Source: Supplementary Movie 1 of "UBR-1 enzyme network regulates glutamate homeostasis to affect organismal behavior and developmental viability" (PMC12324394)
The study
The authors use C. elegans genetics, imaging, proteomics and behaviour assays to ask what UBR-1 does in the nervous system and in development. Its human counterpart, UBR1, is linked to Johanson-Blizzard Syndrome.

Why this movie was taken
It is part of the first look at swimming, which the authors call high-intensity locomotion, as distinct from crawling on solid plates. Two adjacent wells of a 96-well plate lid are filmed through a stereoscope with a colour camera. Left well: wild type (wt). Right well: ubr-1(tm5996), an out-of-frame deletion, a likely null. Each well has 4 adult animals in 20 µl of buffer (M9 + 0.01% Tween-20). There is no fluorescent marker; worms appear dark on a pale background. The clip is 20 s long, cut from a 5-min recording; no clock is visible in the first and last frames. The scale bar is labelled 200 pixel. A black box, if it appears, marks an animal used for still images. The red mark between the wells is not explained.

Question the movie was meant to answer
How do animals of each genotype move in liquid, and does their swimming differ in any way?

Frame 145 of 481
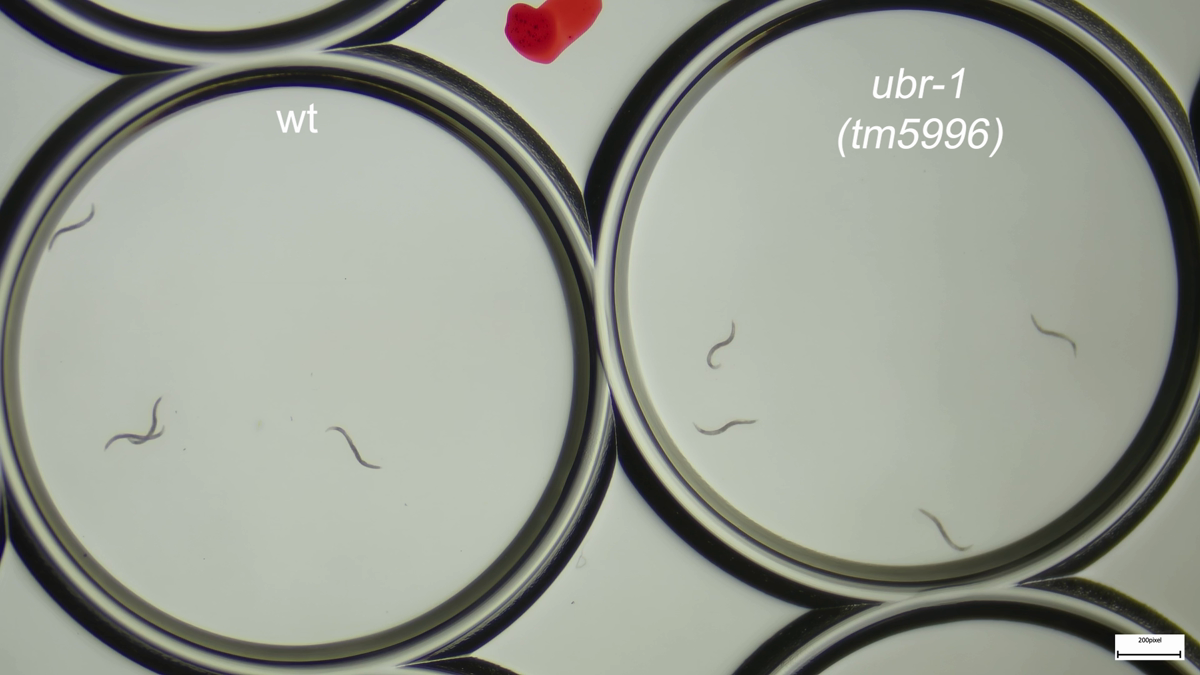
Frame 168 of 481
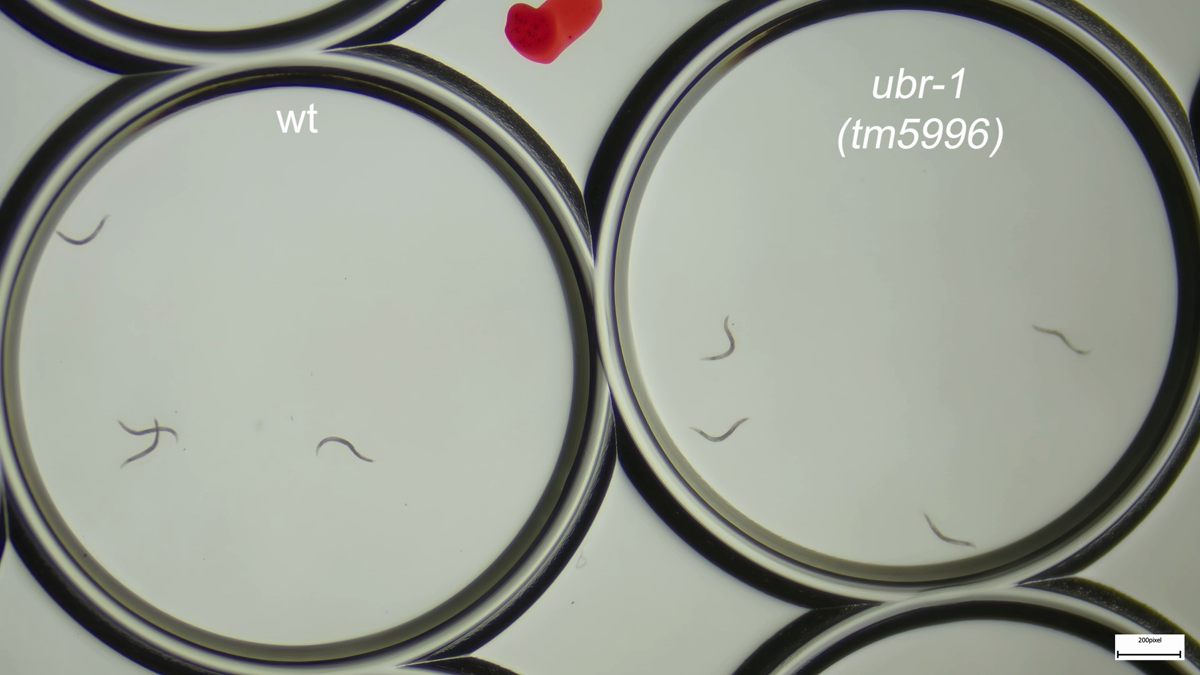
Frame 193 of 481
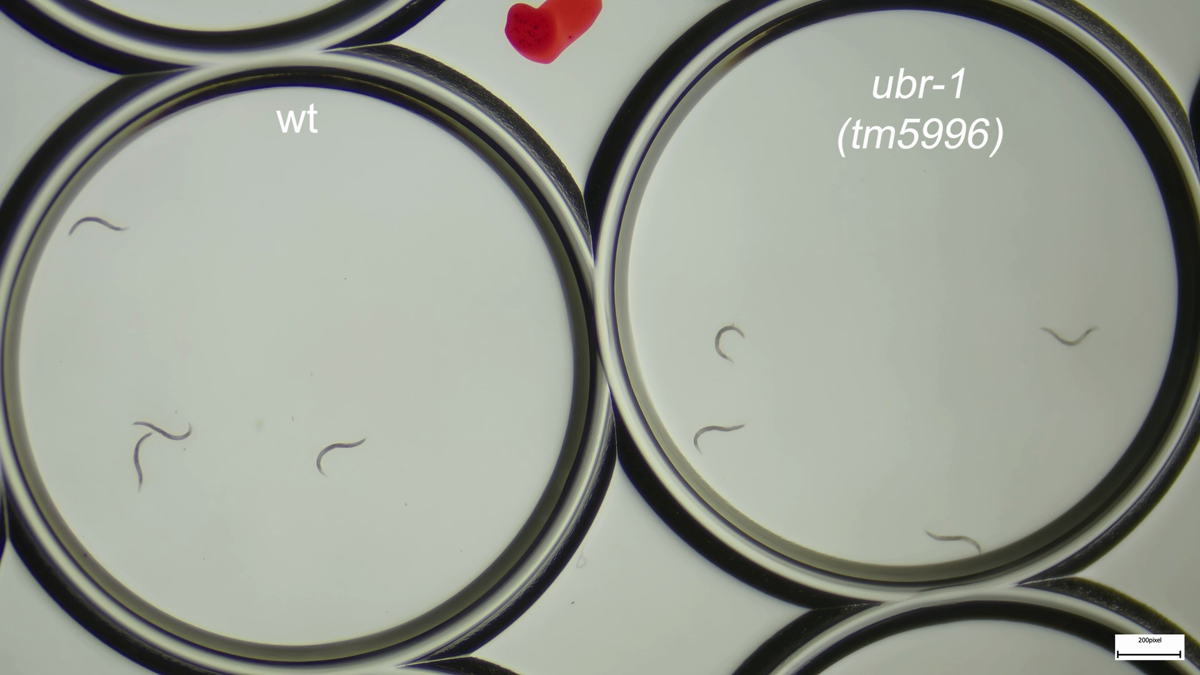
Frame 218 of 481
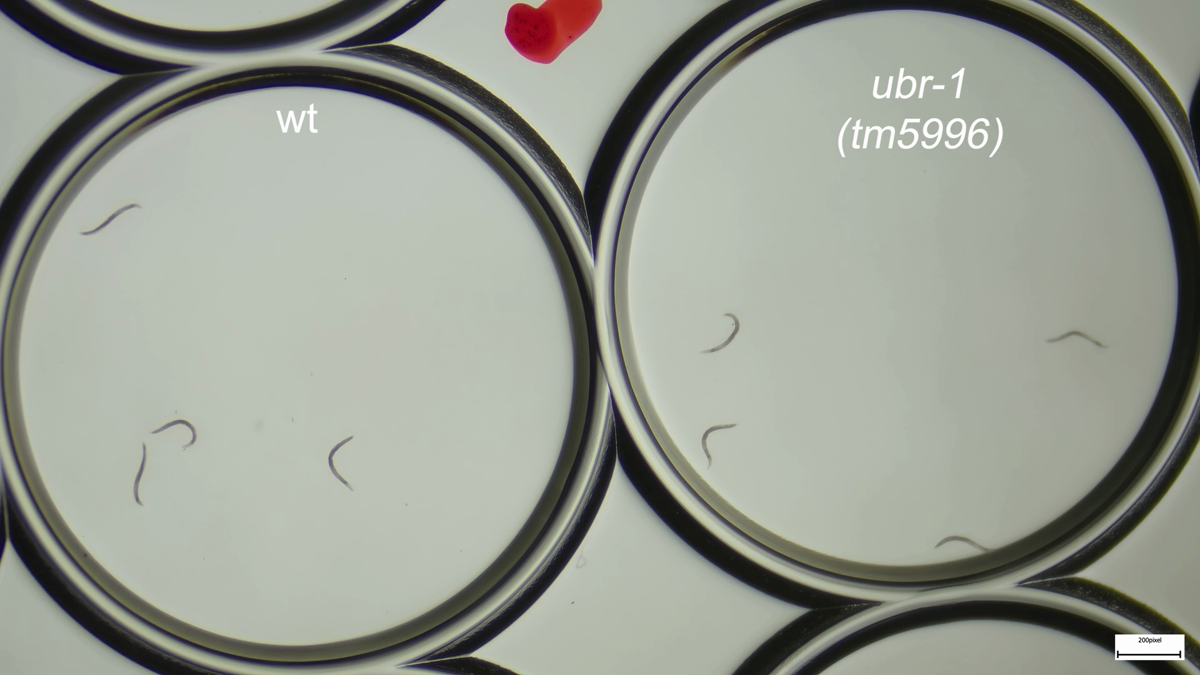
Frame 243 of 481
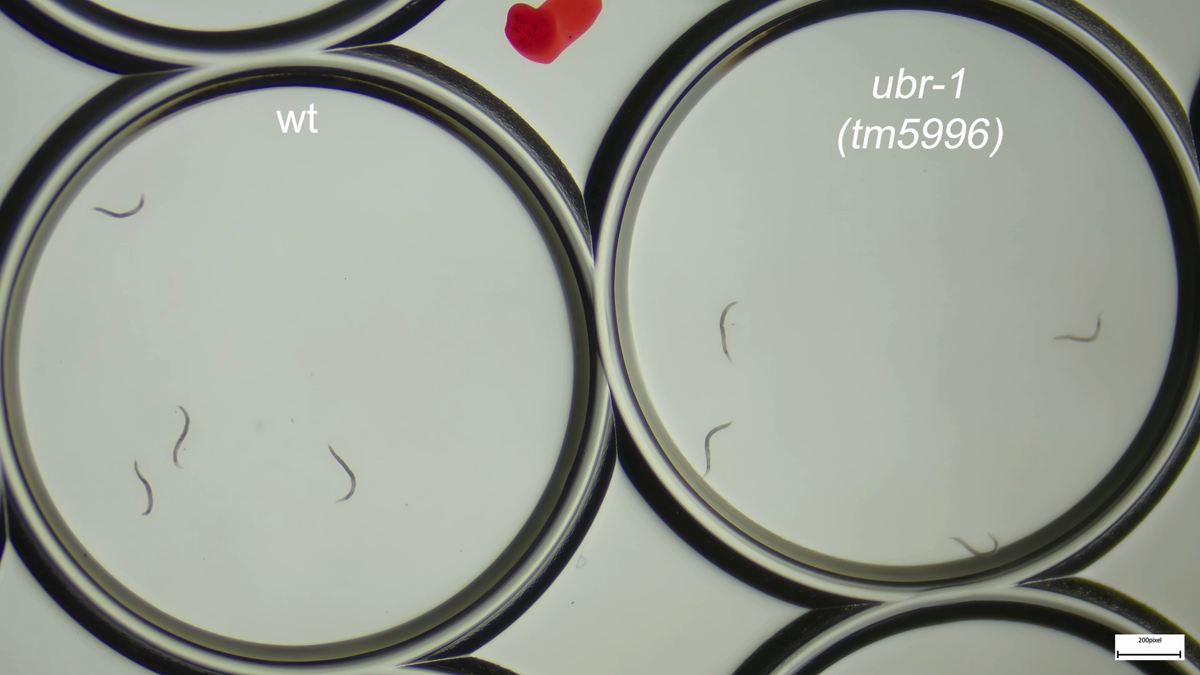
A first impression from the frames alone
Backward swimming runs more than three times slower than forward swimming in the same ubr-1 animal. Seen: bends start at the tail and move to the head, and the body drifts tail-first. Same-sided tail bends are nearly 3 s apart, and both half-strokes are slow. The same worm beats forward at about 0.8 s before and after. A fixed muscle or body-stiffness defect would slow both directions. Known: backward movement uses A-class motor neurons and a separate premotor circuit, and ubr-1 reversals on plates are stiff and long. Inference: without UBR-1, the backward oscillator or its premotor drive may switch sides very slowly, and liquid reveals this as slow deep waves rather than stiffness. My summary noted two wild-type reversals of about 1.1-1.4 s in a second recording. This is still a single mutant event.

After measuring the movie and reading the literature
One mutant worm swims backward unusually slowly
In the only complete backward swim seen among eight worms lacking UBR-1, a bending cycle took about 2.4 to 3.1 seconds against about 0.8 to 0.9 forward, a bigger slowdown than the roughly two-fold one in three normal worms, but one event cannot show that the mutation affects backward swimming in particular.

The claim needs many mutant and wild-type reversals, rescue and neuron recordings. None can be had here: the two swimming clips hold one complete mutant reversal (1 of 8 animals) and three wild-type ones (3 of 8). What follows describes that one event.

A swimming worm bends from head to tail; backing up, bends start at the tail. In this clip (Supplementary Movie 2) one ubr-1 worm backs up for over five seconds. One unbroken track covers the switch, and bend direction and drift both reverse. A backward cycle lasts 58-69 frames by crossings (2.4-2.9 s) and up to 75 by eye, against 19-21 forward; a less reliable phase fit gave 98. Normal worms in the same frames keep time.

Normal worms also slow down backward, to about 1.25 s or 1.6-2.0 times forward, so about two-fold of the 'three times' is ordinary. The mutant excess (about 2.9-3.6) is what remains. Its bends are about as deep as normal, but its leading tail swings at half the normal reversal rate.

Three results count against a backward-only defect. Two mutants swim forward in slow, deep coils of about 1.55 s, with half-cycles up to about 32 frames that overlap the reversal. My earlier census missed these by dropping coils. The mutant tail also swings more slowly than wild type in forward swimming (0.73-1.00 against 0.94-1.35), while the head is normal; this worm's tail moves at the same rate in both directions. A slow tail would matter most when the tail leads. That forward difference is largely expected from longer cycles, so it does not decide between the readings. Thirdly, earlier plate work found shallow bends, not deep ones. In favour, a second mutant begins a slow tail bend before the clip ends.

The contrast in this worm is seen; its cause, and any neuron, is untested. The source figures opened plot average swimming speed or drug response, never direction or cycle period. The nearest paper reports stiff, long ubr-1 reversals on plates, rescued in premotor interneurons; related work ties slow reversal waves to A-class neurons. Left as new is a slow, deep backward cycle in liquid, seen once. The authors' five-minute recordings could test it: compare backward/forward period ratios and tail swing rate by genotype, scoring coils separately.

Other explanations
1. Posterior body slow in both directions, forward swimming being paced by a normal head; about 25%. For: forward tail swing rate is 0.73-1.00 in 10 mutant stretches (6 animals) against 0.94-1.35 in 12 wild-type stretches, while head rates overlap (1.56-2.03 against 1.60-2.19); this worm's tail rate is the same backward (0.79) as forward (0.82-0.84), whereas wild-type tails speed up. The authors note abnormal tails. Against: lower forward tail rate is largely what a longer cycle and slightly smaller tail bend predict, so it is not independent proof; chosen after seeing the event. This weakens the first reader's point that a fixed defect would slow both directions.
2. General slow, coil-linked state; about 20%. For: two mutants run at about 37-38 frames (1.55 s) with deep head coils (main tracks 7 and 2), with half-cycles up to about 32 frames. Against: their leading end swings fast (1.56-1.58), so they hold bends, whereas the reversal also swings slowly. Their forward direction is inferred from end darkness and coil continuity across gaps.
3. Chance variation between reversals; about 15%. For: one event. Against: wild type is tight, 29.7-30.9 frames.
4. Ordinary backward slowing alone, crawling gait, or artefact (head/tail swap, repeated frames, wall); about 5% together. About two-fold slowing is normal and already in the ratio; wavelength is about 3 body lengths by a rough fit, unlike crawling.

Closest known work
Nearest: PMC5931689 (2018; passages opened). ubr-1 reversals on plates bend less, last longer and start less often, with synchronised A-class motor neurons; rescued by premotor UBR-1 or by removing GOT-1. Same: gene and reversal defect. Left as new: liquid, deep alternating bends, and a long cycle; one event.
PMC7986531 (2021; passages opened): GABA-transmission mutants undulate slowly in forward and backward swimming. Differs: another pathway, both directions.
PMC5780044 (2018; passages opened): A-class neurons drive backward movement; loss of UNC-2 slows reversal waves; A-neuron ablation can give slow tail-led bending. Differs: manipulation.
PMC11961118 (2025; passages opened): restates stiff ubr-1 reversals.
PMC12324394 (source): swimming speed only.

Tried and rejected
Repeated frames as cause: few in the window, wild type normal in the same frames. Head/tail swap: unbroken track. Counting main tracks 2 and 7 as slow reversals: end darkness keeps its sign before and after the coils, though weakly for track 7, and coils unwind as head coils. Media-1 boxed mutant, frames 1-41: same end later leads forward swimming, not counted. Media-1 tracks 2 and 7: overlaps and coils. Phase-fit 97.6 frames: set aside. My first claim that no other half-cycle exceeds 22 frames: narrowed, since coils were dropped. Media-4 plates: not scored.

